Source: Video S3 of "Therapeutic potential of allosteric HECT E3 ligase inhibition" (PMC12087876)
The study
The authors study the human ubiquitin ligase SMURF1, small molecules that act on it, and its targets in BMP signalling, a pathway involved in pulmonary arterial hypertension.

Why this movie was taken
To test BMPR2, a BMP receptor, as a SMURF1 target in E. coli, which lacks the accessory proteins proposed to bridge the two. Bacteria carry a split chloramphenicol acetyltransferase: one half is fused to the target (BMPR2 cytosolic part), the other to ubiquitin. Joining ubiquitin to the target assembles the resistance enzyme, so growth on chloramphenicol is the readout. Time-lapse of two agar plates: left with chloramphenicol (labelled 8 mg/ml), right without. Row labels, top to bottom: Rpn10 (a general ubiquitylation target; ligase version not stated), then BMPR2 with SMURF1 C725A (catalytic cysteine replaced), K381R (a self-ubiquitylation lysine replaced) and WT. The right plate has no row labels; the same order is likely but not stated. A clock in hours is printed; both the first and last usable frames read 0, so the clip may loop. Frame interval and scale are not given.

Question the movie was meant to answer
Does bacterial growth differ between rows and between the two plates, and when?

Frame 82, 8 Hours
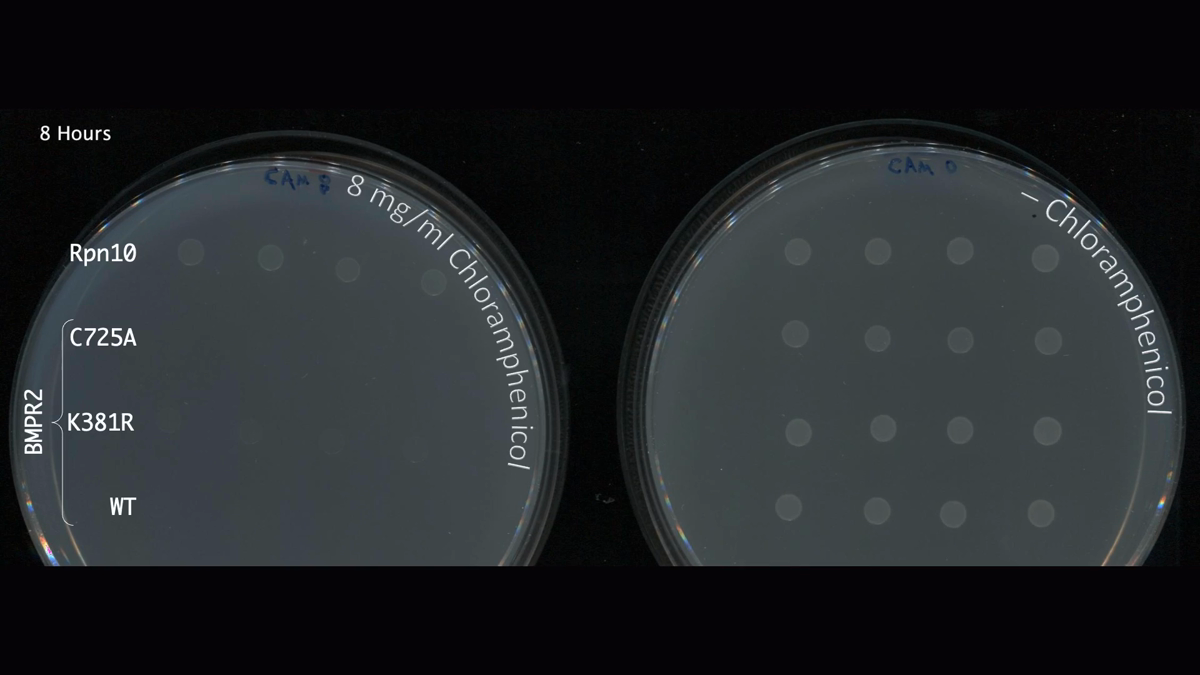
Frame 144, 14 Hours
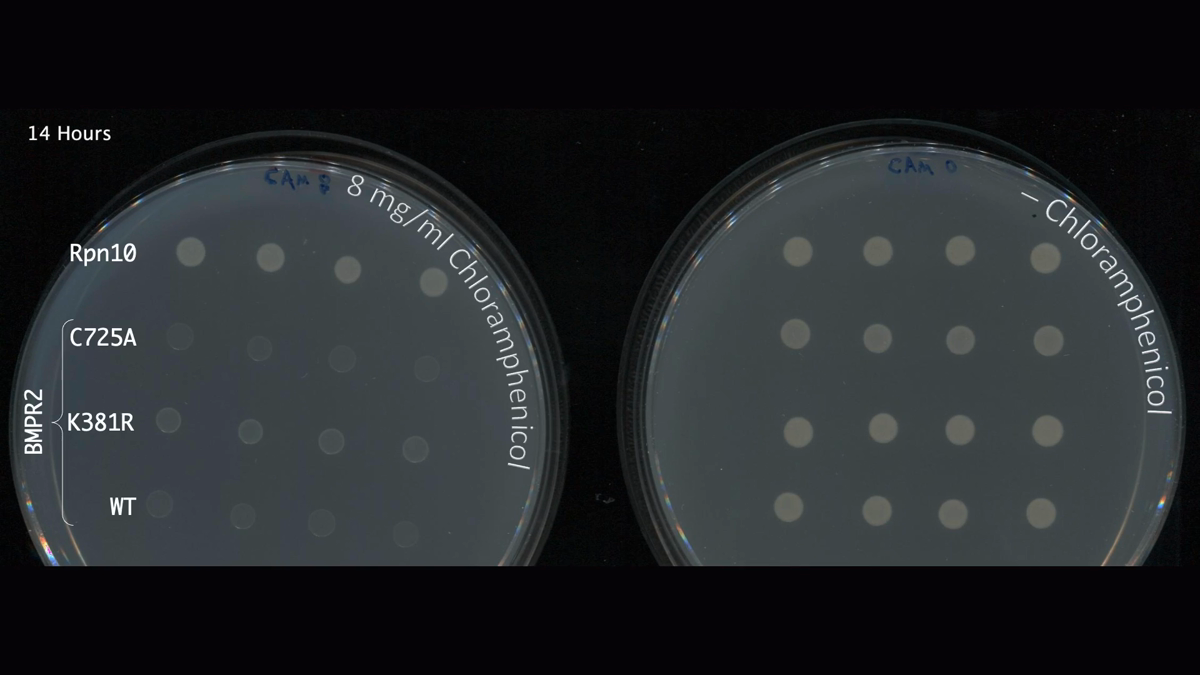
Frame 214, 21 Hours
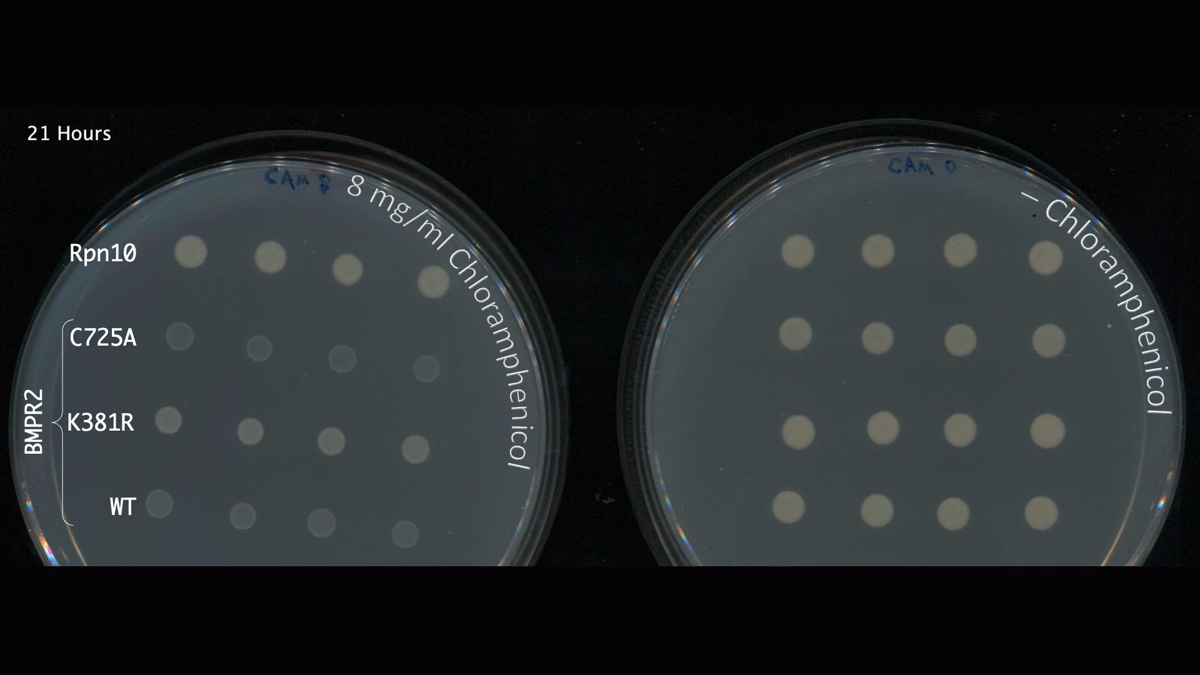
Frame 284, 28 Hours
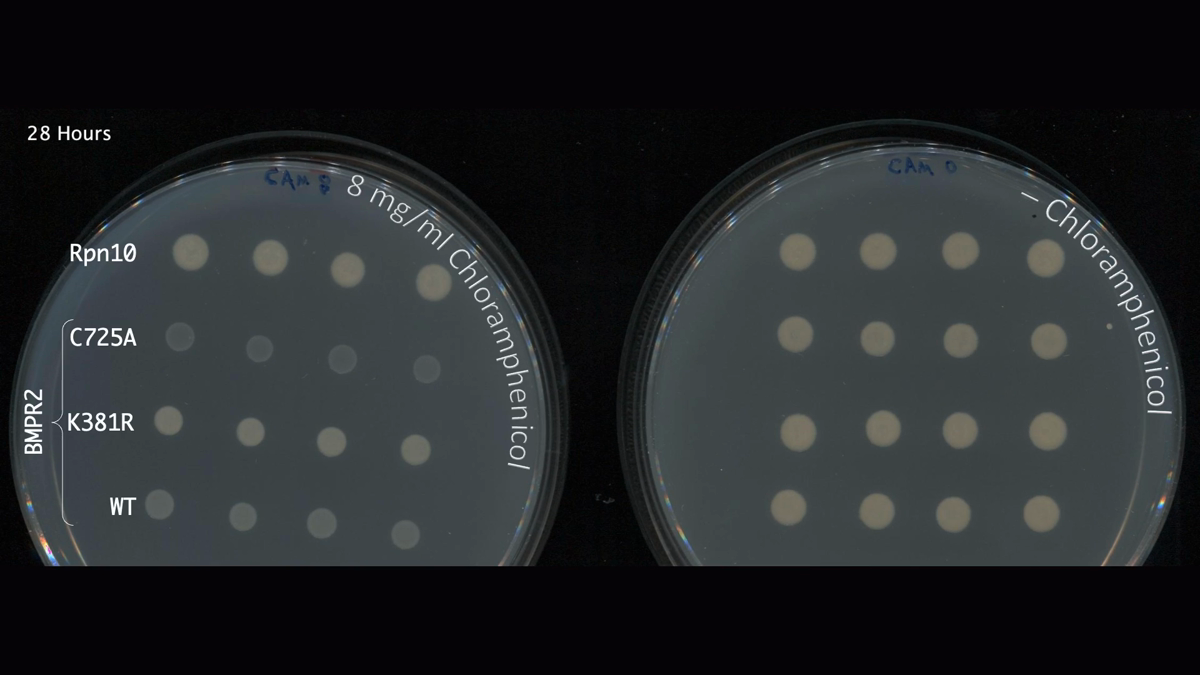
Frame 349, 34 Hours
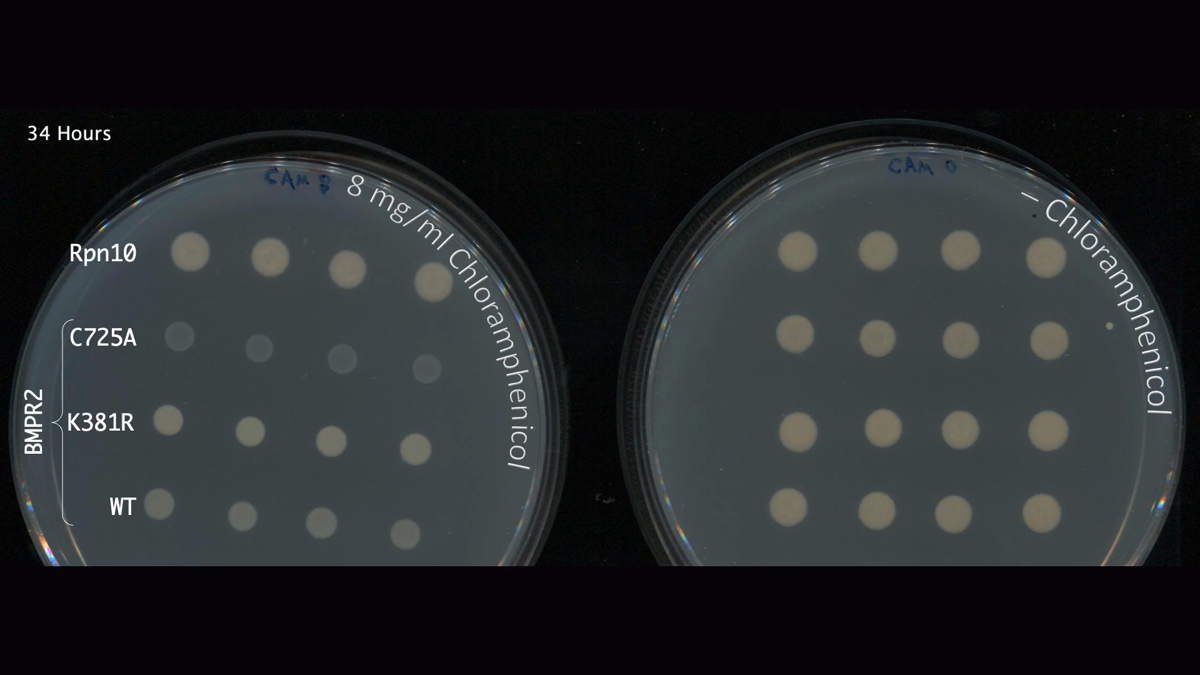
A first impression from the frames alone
K381R outperforms WT in a host without a proteasome. Frames: K381R leaves a trace at about 8 h and is plain by 10 h. WT and C725A appear near 11 h. The presumed K381R and WT rows emerge almost together without drug, so inoculum or general fitness does not explain the lead. Established: E. coli lacks the 26S proteasome, so K381R cannot work by sparing SMURF1 from proteasomal decay. Inference: self-modification at K381 may restrain the enzyme directly or divert ubiquitin from BMPR2. Unequal ligase expression or bacterial proteolysis is not excluded.

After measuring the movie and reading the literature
Known hyperactive SMURF1 mutant speeds bacterial growth
On one antibiotic plate, all four spots of bacteria carrying a SMURF1 enzyme with one self-tagging site removed grew about three to seven hours ahead of all four spots with the normal enzyme, as the authors already report and plot, with a cause they propose but that was not tested here.

SMURF1 tags proteins with ubiquitin. In this assay bacteria survive chloramphenicol when ubiquitin is joined to BMPR2, which assembles a split resistance enzyme. The first reader noted that bacteria with SMURF1 K381R, lacking one self-tagging site, outgrow wild type although E. coli has no proteasome.

The cause was not tested: no ligase blot, double mutant or purified-enzyme comparison was available, and there is one plate pair.

The growth difference is real. On drug, 4 of 4 K381R spots precede 4 of 4 wild-type spots at every threshold from 2 to 30 grey levels; only at 1, near noise, does one of 16 pairs reverse. K381R rises by 2 at 8.4±0.4 h, wild type at 11.4±0.9 h and dead C725A at 11.8±0.6 h. By 20 grey levels the lead is about seven hours. None of six empty patches rises.

Three measurements limit the reading. First, without drug the presumed K381R row also leads, by 0.1-0.4 h over most of the range and 1.2 h near the plateau, which is higher (44.9 vs 41.5). Scaling each row to its own no-drug plateau removes much of the endpoint gap but keeps the half-time gap: 17.9-19.3 h against 24.2-26.4 h. Those rows are unlabelled. Second, wild type tracks dead enzyme until about 18 h, so its early growth is probably background. Third, the 8 h trace is visible but not significant.

The paper reports this. Its text and movie legend say the hyperactive mutant increases BMPR2 ubiquitylation and growth. Figure 4C plots it, including the early wild-type/C725A overlap; my final ratios, 0.83 and 0.35, match its roughly 0.84 and 0.36. SMAD1 and Rpn10 give the same order.

The mechanism is theirs too: K381R escapes self-ubiquitylation-dependent regulation known for NEDD4/Rsp5, through oligomerization and inactivation. E6AP K466R is also hyperactive, and E6AP self-tags at K466 in E. coli, though that gel does not show inactivation. A review describes autoinhibited Rsp5 and NEDD4 trimers. Two primary papers could not be opened.

Excluding proteasomal sparing is sound, established reasoning but a small addition. Direct restraint is most likely (about 65%); unequal ligase levels (about 18%) and diversion of reporter ubiquitin (about 10%) remain open. A K381R/C725A mutant would test dependence on catalysis, not separate these.

Verdict: confirmed, already in the source paper, low interest.

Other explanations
1. More K381R protein (expression, solubility, bacterial proteolysis): about 18%. For: no matched ligase blot was found. Against, weakly: similar outcome for E6AP K466R. The repeat on three SMURF1 targets does not discriminate, since more enzyme would do the same.
2. WT spends the reporter ubiquitin (C-CAT-Ub) on itself, so K381R leaves more for BMPR2: about 10%. For: self-tagging happens in this host for E6AP. Against: K381 is unlikely to be the only self-tagged lysine (inference). Untested.
3. General fitness or inoculum: about 5% as the main cause. For: presumed K381R leads by up to 1.2 h and plateaus higher without drug. Against: the drug-plate lead is far larger and survives scaling to each row's own no-drug plateau. The no-drug row order is unlabelled.
4. Plate position or imaging: under 2%. K381R lies between the two slow rows; 0 of 6 empty patches rise.
5. Background growth without catalysis explains C725A and probably WT before 18 h, but not K381R's excess.

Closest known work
PMC12087876 (source; opened): nearest. Same mutant, target, assay and result, plotted and called hyperactive, with a self-ubiquitylation/oligomerization mechanism. Left over: only the explicit remark that the host has no proteasome, and the small no-drug differences.
PMC7005916 (review; opened): ubiquitylation drives Rsp5 and NEDD4 into autoinhibited trimers; SMURF1 homodimers are inactive. Same principle; in the passages read it does not cover K381R, BMPR2 or bacterial growth.
PMC5437815 (Attali et al.; tried, not open) and PMC3240853 (Wan et al.; tried, not open): known only through the review and source paper.

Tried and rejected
Held hourly scans limit timing but do not create the lead. Drift or illumination: 0 of 6 empty patches rise to 2. Fitness: a real but small no-drug lead; the half-time gap survives scaling to it, while the endpoint gap largely does not. My earlier statement of a 0.1-0.4 h no-drug lead left out 0.6 h at 1 and 1.2 h at 30 grey levels. Other movies: animations. Searches for other SMURF1 K381R reports returned only the source paper as relevant. Two scripts failed and were rerun.

